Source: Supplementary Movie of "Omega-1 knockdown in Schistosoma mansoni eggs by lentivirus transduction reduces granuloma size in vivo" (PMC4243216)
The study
The authors expose eggs of the blood fluke Schistosoma mansoni, isolated from the livers of infected mice, to lentivirus carrying microRNA-adapted short hairpin RNAs against one of three egg genes (omega-1, ipse or kappa-5). Controls are empty-vector virus or no virus. Eggs are kept in culture for several days, and some batches are later injected into mice.

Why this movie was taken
To check the condition of the eggs and of the miracidia (larvae) inside them. Eggs were examined by microscope daily in culture, and hatching was induced 10 days after virus exposure; the paper does not say which of these the clip shows. It is a single greyscale view, apparently transmitted light, of several eggs, with no labels and no fluorescent signal shown. The treatment of these eggs, magnification, frame interval and duration are not given. 30 frames, 694 by 516 pixels; no scale bar or clock.

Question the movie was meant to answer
What is the state of the eggs and the miracidia within them, and does it change during the recording?

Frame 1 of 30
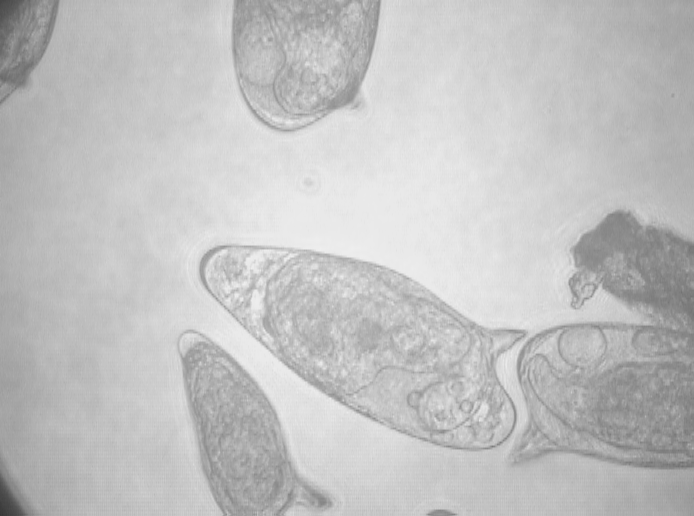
Each *Schistosoma mansoni* egg is a larva in a protective case: a rigid, cross-linked protein shell with the species' lateral spine encloses thin envelopes, fluid and a developing miracidium. In earlier work, eggs were shown to release proteins through shell pores that act on host tissue; IPSE, for one, is enriched just beneath the shell and absent from the larva itself [PMC3201919]. A mature miracidium has cilia, muscle, a neural mass, glands and flame cells, and fresh water normally triggers it to hatch. The study uses lentivirus to deliver hairpin RNAs against three such egg genes, so the movie asks whether the eggs still hold living larvae; which treatment these eggs received is unknown.

The visible shells look intact and none is seen hatching. The central egg holds a large, sharply bounded body with internal masses, probably an advanced miracidium, beside a fluid space and round vesicles near its spined end. The egg beside its spine also has a distinct larva-like body and large vesicles. The slimmer egg is packed with uniform granular material and shows no clear larva, so it may be immature or degenerating. Organised anatomy suggests viability, but only contraction, ciliary beating or flame-cell flicker would show it, and a single frame cannot.

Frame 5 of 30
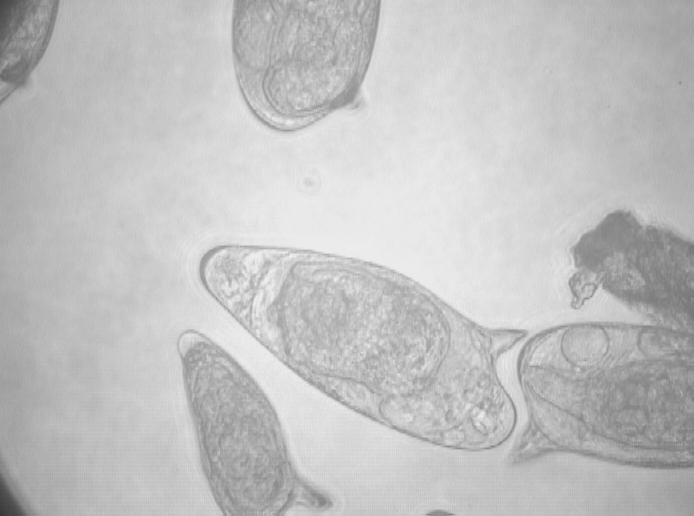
The miracidium in the central egg is alive and moving under its own muscle power. Its body first stretches into the spined end, bends around a pocket of vesicles there, then shortens into a compact oval that leaves this end to fluid and vesicles. The shell and spine stay fixed and sharp, so drift or refocusing cannot explain the change. Miracidia are known to have circular and longitudinal body-wall muscles [PMC11349301]; probably the circular fibres squeeze the body longer and the longitudinal ones shorten it again. The vesicles shift as the larva displaces the surrounding fluid, so the space seen earlier was a passing posture rather than a fixed compartment.

The larva in the egg cut off by the field edge also reshapes its rounded end and presses against the neighbouring vesicle, and the one beside the central spine changes outline more modestly, its narrow front lobe flattening. In the egg of which only a corner is visible, the tissue behind the spine also rearranges inside a fixed shell, so it probably holds a living larva too. The slim egg's granular contents do not visibly move, which leaves its viability open. No shell opens, so this is movement inside the egg, not hatching.

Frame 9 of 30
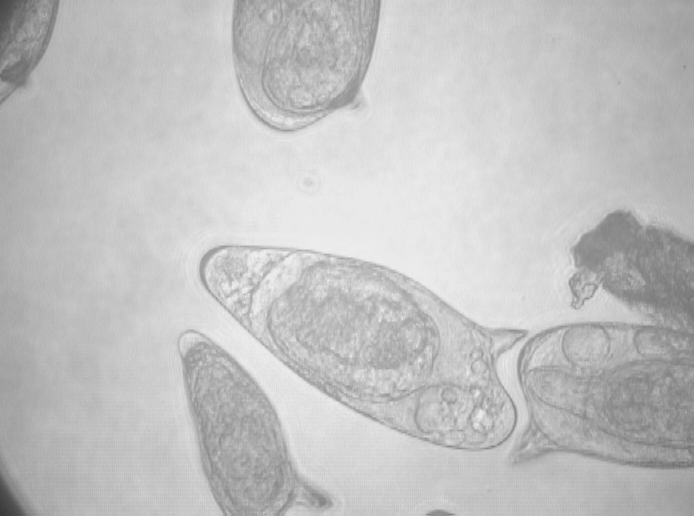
The central miracidium stays contracted, with its activity now going into reshaping and turning rather than another stretch. Its angular, creased outline rounds into a smooth oval by frame 7, and by frame 9 it leaves a clearer fluid crescent toward the spineless end. The two darker patches of inner tissue lengthen and come to lie almost end to end, though they can still be told apart. The larva is probably rolling within the shell, or its muscles are pushing soft tissue around inside a body of nearly constant volume.

At the spined end, the large vesicle goes from squashed to round and sharply bounded once the larva draws back. Its recovery suggests an intact, flexible membrane that the body had been compressing.

The neighbour beside the central spine pushes out a blunt, rounded lobe toward its shell end in frames 7 and 8 and has flattened it again by frame 9, a short push-and-release that is firmer evidence that it too is alive. The larva at the field edge loses the fold in its end and broadens. The slim egg's contents remain still, and every shell stays closed.

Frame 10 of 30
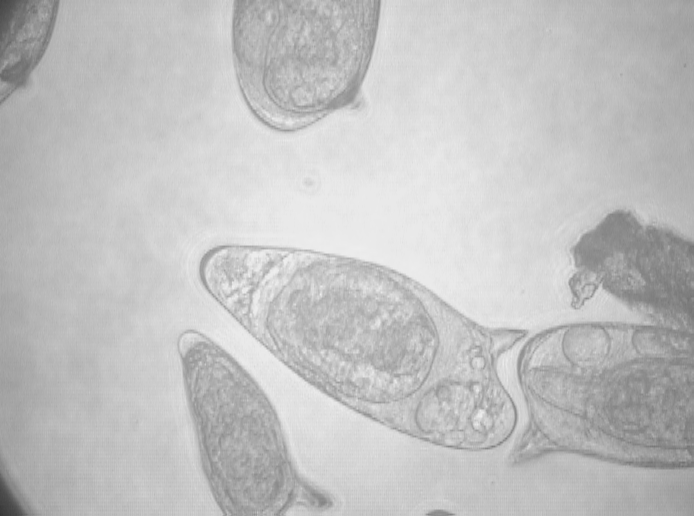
The central miracidium stays contracted and active, moving its internal tissues while barely changing length. Its outline remains a compact oval, with a slightly more angular end toward the spine, but the pattern of darker and paler tissue inside it is rearranged. Rolling around its long axis would do this, as would local muscle contractions shifting soft tissue within the body wall; one step cannot separate them. Two darker areas can still be told apart.

The clear crescent at the spineless end narrows slightly as the larva's shoulder fills it, while the large vesicle stays round, showing no renewed push toward the spined end.

The larva beside the central spine hardly changes: its front keeps the flattened outline it took up in the previous frame, so it is resting between movements rather than withdrawing further. The larva at the field edge changes only subtly. The slim egg shows no movement, and no shell opens.

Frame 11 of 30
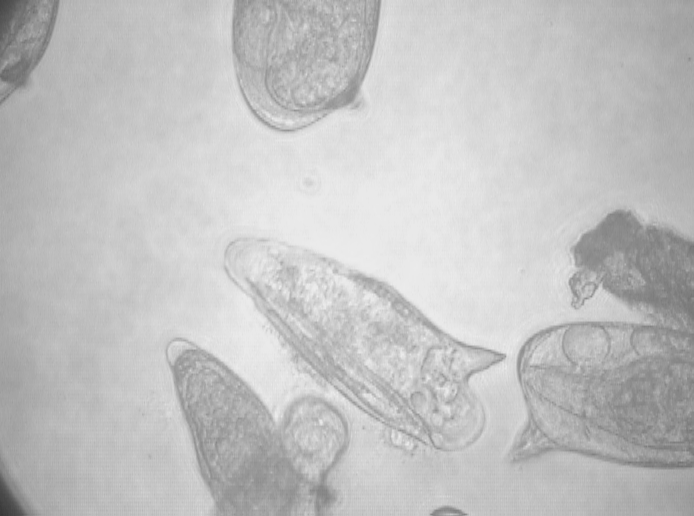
The central egg has hatched. Its shell has split along the long side opposite the spine and is now about a fifth narrower, with long parallel edges along the gap. The compact larva has gone from inside, leaving loose granular material and small vesicles. The rounded lobe beyond the spine is probably the spined pole of the shell itself, because its outline runs on from the spine base and ends at the split; it looks thin now that little lies behind it. The shell has also swung round and looks a little shorter, so it has probably tilted or rolled, which would account for part of the narrowing. In *S. japonicum*, the osmotic change on entering fresh water is the main cue, the active larva helps break the shell, and the split always runs lengthwise [PMC2575399]. The earlier stretching and turning fits that preparation, and suggests, without proving, that this clip shows induced hatching.

The exit itself falls between frames. A new rounded body now protrudes from the slim egg, whose adjoining part is darker and blurred, so the freed miracidium probably lies across it; an expelled vesicle is the alternative. The slim egg has shifted, probably nudged by the larva or escaping fluid, so this says nothing about its viability. The larva beside the spine and the one at the field edge remain enclosed.

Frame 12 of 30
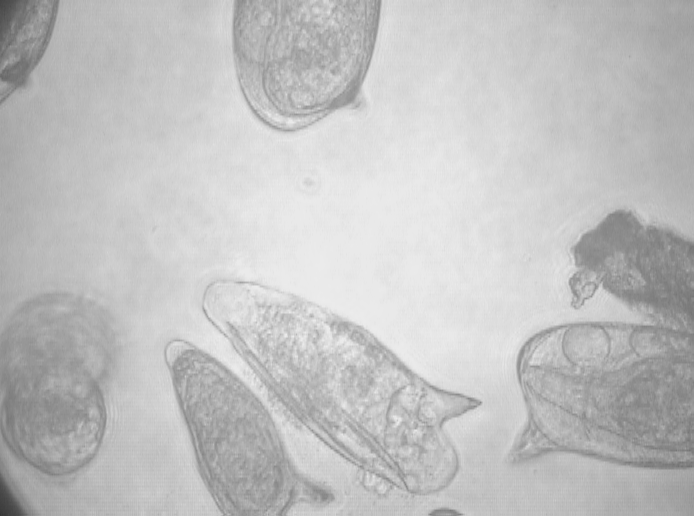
The miracidium is now free-swimming: a rounded body has appeared well away from the shell, beyond the slim egg, and the body that covered that egg in the last frame has gone. Moving this far in one interval fits a larva driven by its own cilia and makes an expelled vesicle unlikely. In other work, the ciliated plates propel the hatched miracidium while its muscles steer and reshape it. Here one lobe is sharp and the adjoining one blurred, so the larva is probably bent or tilted out of focus; fast movement during the exposure could also double its outline. Individual cilia cannot be seen.

The empty shell has shifted toward the slim egg while the other eggs stay put, so the larva's wake or a push probably moved it. The vesicles left inside rearrange at the spined end. The slim egg, uncovered, shows its spine and the same granular contents, with no sign of hatching. The other larvae remain enclosed.

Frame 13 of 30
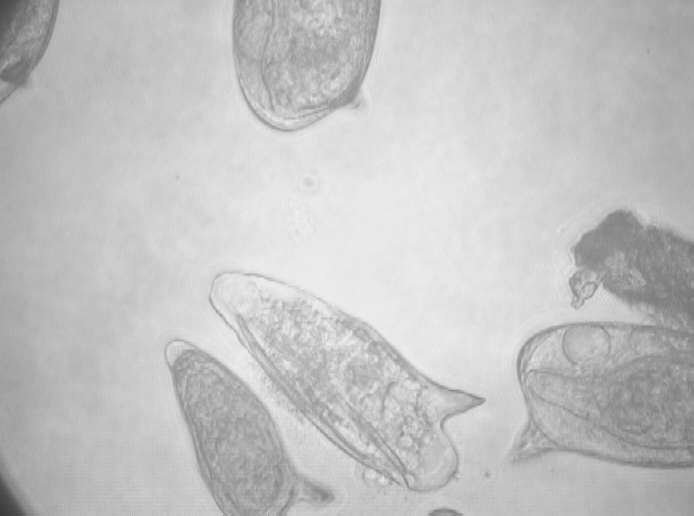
The hatched miracidium has swum out of view: within one interval the water beyond the slim egg is clear, with no collapsed or sinking body left behind. A larva near the field boundary in the last frame could cross it quickly by ciliary swimming, which strengthens the case for a live, motile larva, although its route is unseen and it may also have left the focal plane.

The empty shell swings slightly back from the slim egg, probably in the larva's wake, and keeps its narrow, split form. Its leftover granules and vesicles redistribute toward the spined end, as loose contents would once no larva holds them in place.

The larva beside the central spine was already touching its shell end; now its thicker middle bulges over the second vesicle, leaving one round vesicle clear, while its front tilts slightly toward the spine side. The larva at the field edge loses its rounded end contour, so both are still contracting inside closed shells. The slim egg's contents remain still.

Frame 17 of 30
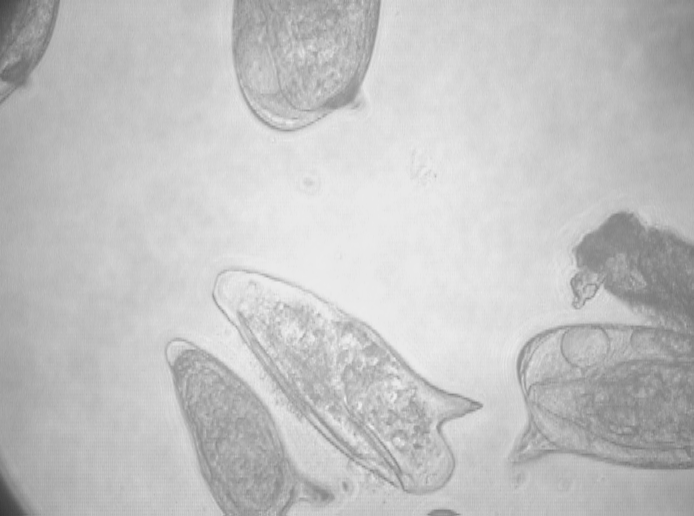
A miracidium swims back through the field, probably the one that just hatched, although a larva from an egg out of view is possible. In frame 16 a large, blurred body streaked lengthwise crosses the water and overlaps the field-edge egg, whose shell stays sharp through it. In frame 17 the water there is clear, and a dark, unfocused shadow stands for that frame alone at the far field boundary, so the larva has probably crossed the field and is leaving. Particles ahead of it are carried the same way by about a sixth of an egg length as it arrives, far less than the larva itself, and the empty shell shifts slightly after it passes. This fits a fast ciliary swimmer at a different depth trailing a wake, better than a general current.

The emptied egg's remnants rearrange: the round vesicles at its spined end give way to a coarse, granular mass, and small bodies outside the gap disperse, so some contents are probably leaking out.

The larva at the field edge rounds its end, stretches it into a tapering, lengthwise-folded point, then rounds it again: a full muscle cycle inside a closed shell. Beside the central spine, the larva keeps its tapered front, but the second vesicle is partly exposed again. The slim egg's contents are unchanged.

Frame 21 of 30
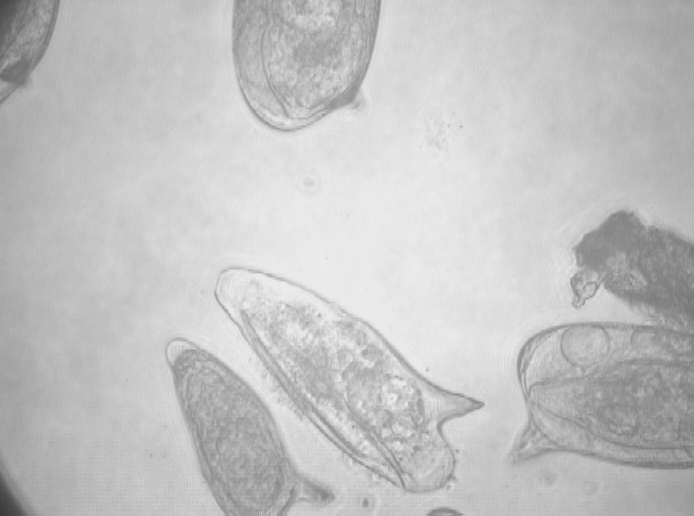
The larva at the field edge moves in a burst after a quiet spell, so it is still alive and under muscular control inside its closed shell. Its rounded end hardly changes through frame 19. It then narrows toward the shell end in frame 20, and by frame 21 a dense internal mass is sharply set off from a paler patch where the tissue had looked evenly granular. The larva has probably rolled or pushed deeper organs into a new position; the shell stays sharp and fixed, so refocusing is unlikely.

The larva beside the central spine holds its tapered posture, with the round vesicle beside it unchanged. This pause does not mean it has died, given its earlier movements.

In the hatched egg, some of the leftover granules near the spine base become enclosed in a faint round outline, so a vesicle is forming or swelling there. Fine particles that lay over the rounded shell pole slide across its rim and out into the water, leaving the pole clearer. They are probably drifting past the shell or released from the split, since the pole's outline stays unbroken. No free miracidium crosses the field, no other shell opens, and the slim egg's contents remain still.

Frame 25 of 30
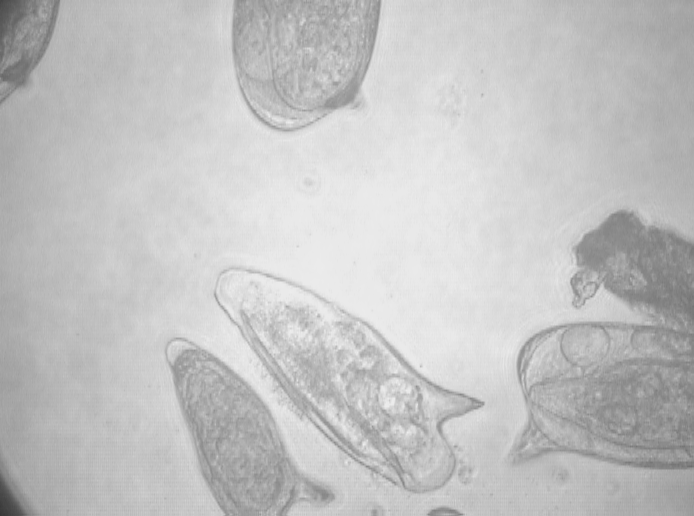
The larva at the field edge runs through another muscle cycle inside its closed shell. It first relaxes from the narrowed shape into a broad, blunt end that almost fills the shell tip. Over the last two intervals it draws back toward the spine side, leaving a fluid space and the faint rounded edge of a neighbouring vesicle. Its dense internal mass gives way to evenly granular tissue, so that mass was probably organs brought into view by rolling or squeezing, not a lasting change. The larva in the corner egg also stirs again after a long quiet spell, its pale granular tissue spreading behind the spine.

In the hatched egg, the round vesicle near the spine base becomes clearer and begins to enlarge, with its remaining granules confined to one side. The remnant is probably swelling with water or fusing with others; vesicles of hatching *S. japonicum* eggs keep expanding after the larva leaves [PMC2575399], which makes swelling the likelier reading. A small cluster now lies just outside the shell pole, probably drifting debris.

The larva beside the central spine holds its tapered posture, the slim egg's contents remain still, and no other shell opens.

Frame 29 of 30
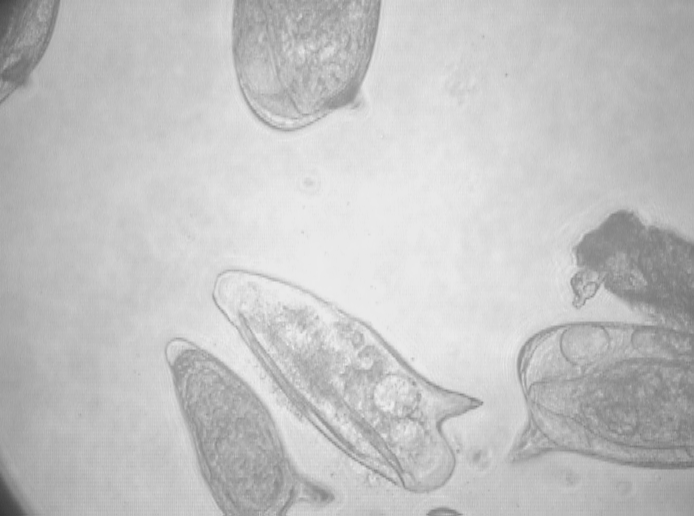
The larva at the field edge starts another reshaping inside its closed shell, so it remains alive and muscular. Its smooth, rounded end draws in from one side and narrows to an angular point near the spine base, exposing more of the neighbouring vesicle, while its even granular tissue becomes coarser and patchier. Local contraction or partial rolling would probably do both. The larva in the corner egg is also active: its pale tissue draws together again and lengthwise folds appear beside it.

In the hatched egg, the clear vesicle near the spine base grows until about frame 28, when it is about a quarter wider than when first outlined, then levels off; a second one beside the shell pole becomes rounder and clearer. Water uptake by envelope remnants fits this slow, stepwise change, though fusion is not excluded. The cluster outside the pole moves away along with other loose particles, so it is probably carried by a weak current, and its position is poor evidence of leakage.

The larva beside the central spine keeps its tapered outline with, at most, a slight internal shift. The slim egg and the empty shell shift together very slightly at frame 29, which fits moving water, but the slim egg's contents stay still, and no other egg hatches.

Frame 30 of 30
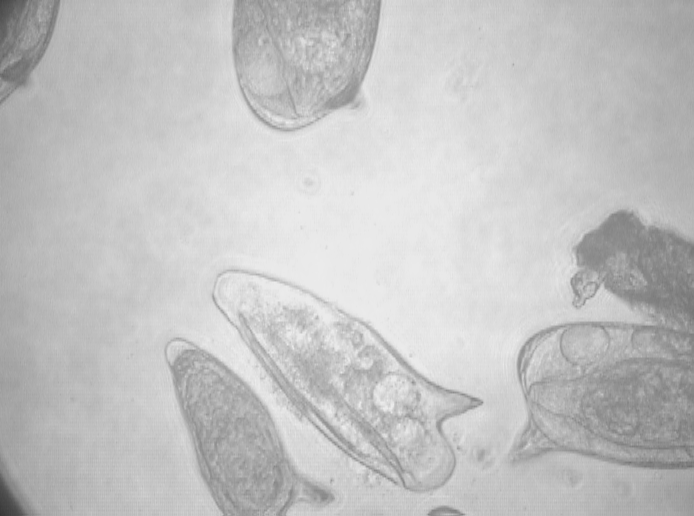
The larva at the field edge carries on the reshaping it began in the last note, so it is still alive and contracting inside its closed shell as the clip ends. Its flank pulls into a straighter, sharper edge running to the point near the spine base. Fine lengthwise creases converge on that point, as in its earlier tapered posture, which suggests body-wall muscle is narrowing and folding this end. The neighbouring vesicle becomes rounder and clearer, probably because the body presses on it less. The larva in the corner egg shifts a little further.

The hatched egg's vesicles and its rounded shell pole hold their size, so any swelling has slowed or paused. The larva beside the central spine keeps its posture, and the slim egg remains still and of uncertain viability.

Overall, the clip shows one larva hatching and at least two others, probably three, moving inside intact shells. It shows that these eggs held living miracidia, but cannot show whether gene silencing changed them.

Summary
Each egg is a rigid shell holding a muscular, ciliated miracidium in fluid among vesicles. In frames 1–5 the central larva stretches into the spined end, then shortens into a compact oval. Through frame 10 it stays contracted while turning or reshaping its internal tissue, and the large vesicle it had squeezed rounds up again. By frame 11 the shell has split lengthwise along the side opposite the spine and narrowed, and the larva is gone from inside. In *S. japonicum*, fresh water is the main cue and the active larva helps break the shell [PMC2575399]; this probably happened here, but the exit falls between frames. A body lies free in the water at frame 12 and is gone at 13. A fast swimmer, probably the same larva, crosses at frame 16, and a shadow at the far boundary in frame 17 is probably the swimmer leaving. The field-edge larva repeatedly narrows and rounds through frame 30. The larva beside the central spine reshapes until about frame 17, then holds a tapered posture. Tissue in the corner egg moves in frames 1–5 and again in 23–30. The slim egg's contents never visibly move. No interval is given, so frame numbers are the only times.

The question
The movie answers this partly. Three eggs hold living, muscular miracidia: the central one (frames 1–10), the field-edge one (frames 1–30) and the one beside the central spine (most clearly frames 1–17). A fourth, mostly out of view in the field corner, probably does too. The state of one egg changes decisively: intact at frame 10, split and emptied at 11, with a free body at 12 and a swimmer at 16. The other shells in view stay closed. The slim egg could be immature, dormant or dead. The movie cannot show whether virus exposure or silencing affected viability, because treatment is unknown and no control is shown. The hatching suggests, but does not prove, the day-10 hatching test.

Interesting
1. The shell looks about a fifth narrower once it splits (frames 10–11), so it may have been held open by internal pressure and sprung inward when released. Low to moderate confidence: it also swings round and looks shorter, so tilt or roll explains part of this, and the larva's push could contribute. Test: high-speed imaging of hatching across a range of osmolarities, with larvae paralysed or active.

2. A vesicle in the emptied egg is outlined by about frame 18, widens by about a quarter by frame 28, then stops. Envelope remnants may keep semipermeable membranes and swell in dilute medium; vesicles of hatched *S. japonicum* eggs also keep expanding after the larva leaves [PMC2575399]. Enlargement is clear, its cause uncertain; fusion is possible. Test: membrane dye with time-lapse, and added solute, which should slow osmotic swelling but not necessarily fusion.

3. Eggs in the same medium behave differently: one hatches, two or three stay active inside, one is still. In *S. japonicum*, eggs placed in water together hatch at different times over a day [PMC2575399], so the active ones may only be later. Larval maturity or shell strength may set the hatching threshold, rather than movement alone. Low confidence, from a few eggs and a short clip. Test: stage many eggs, add viability dye, score movement and follow each to hatching.

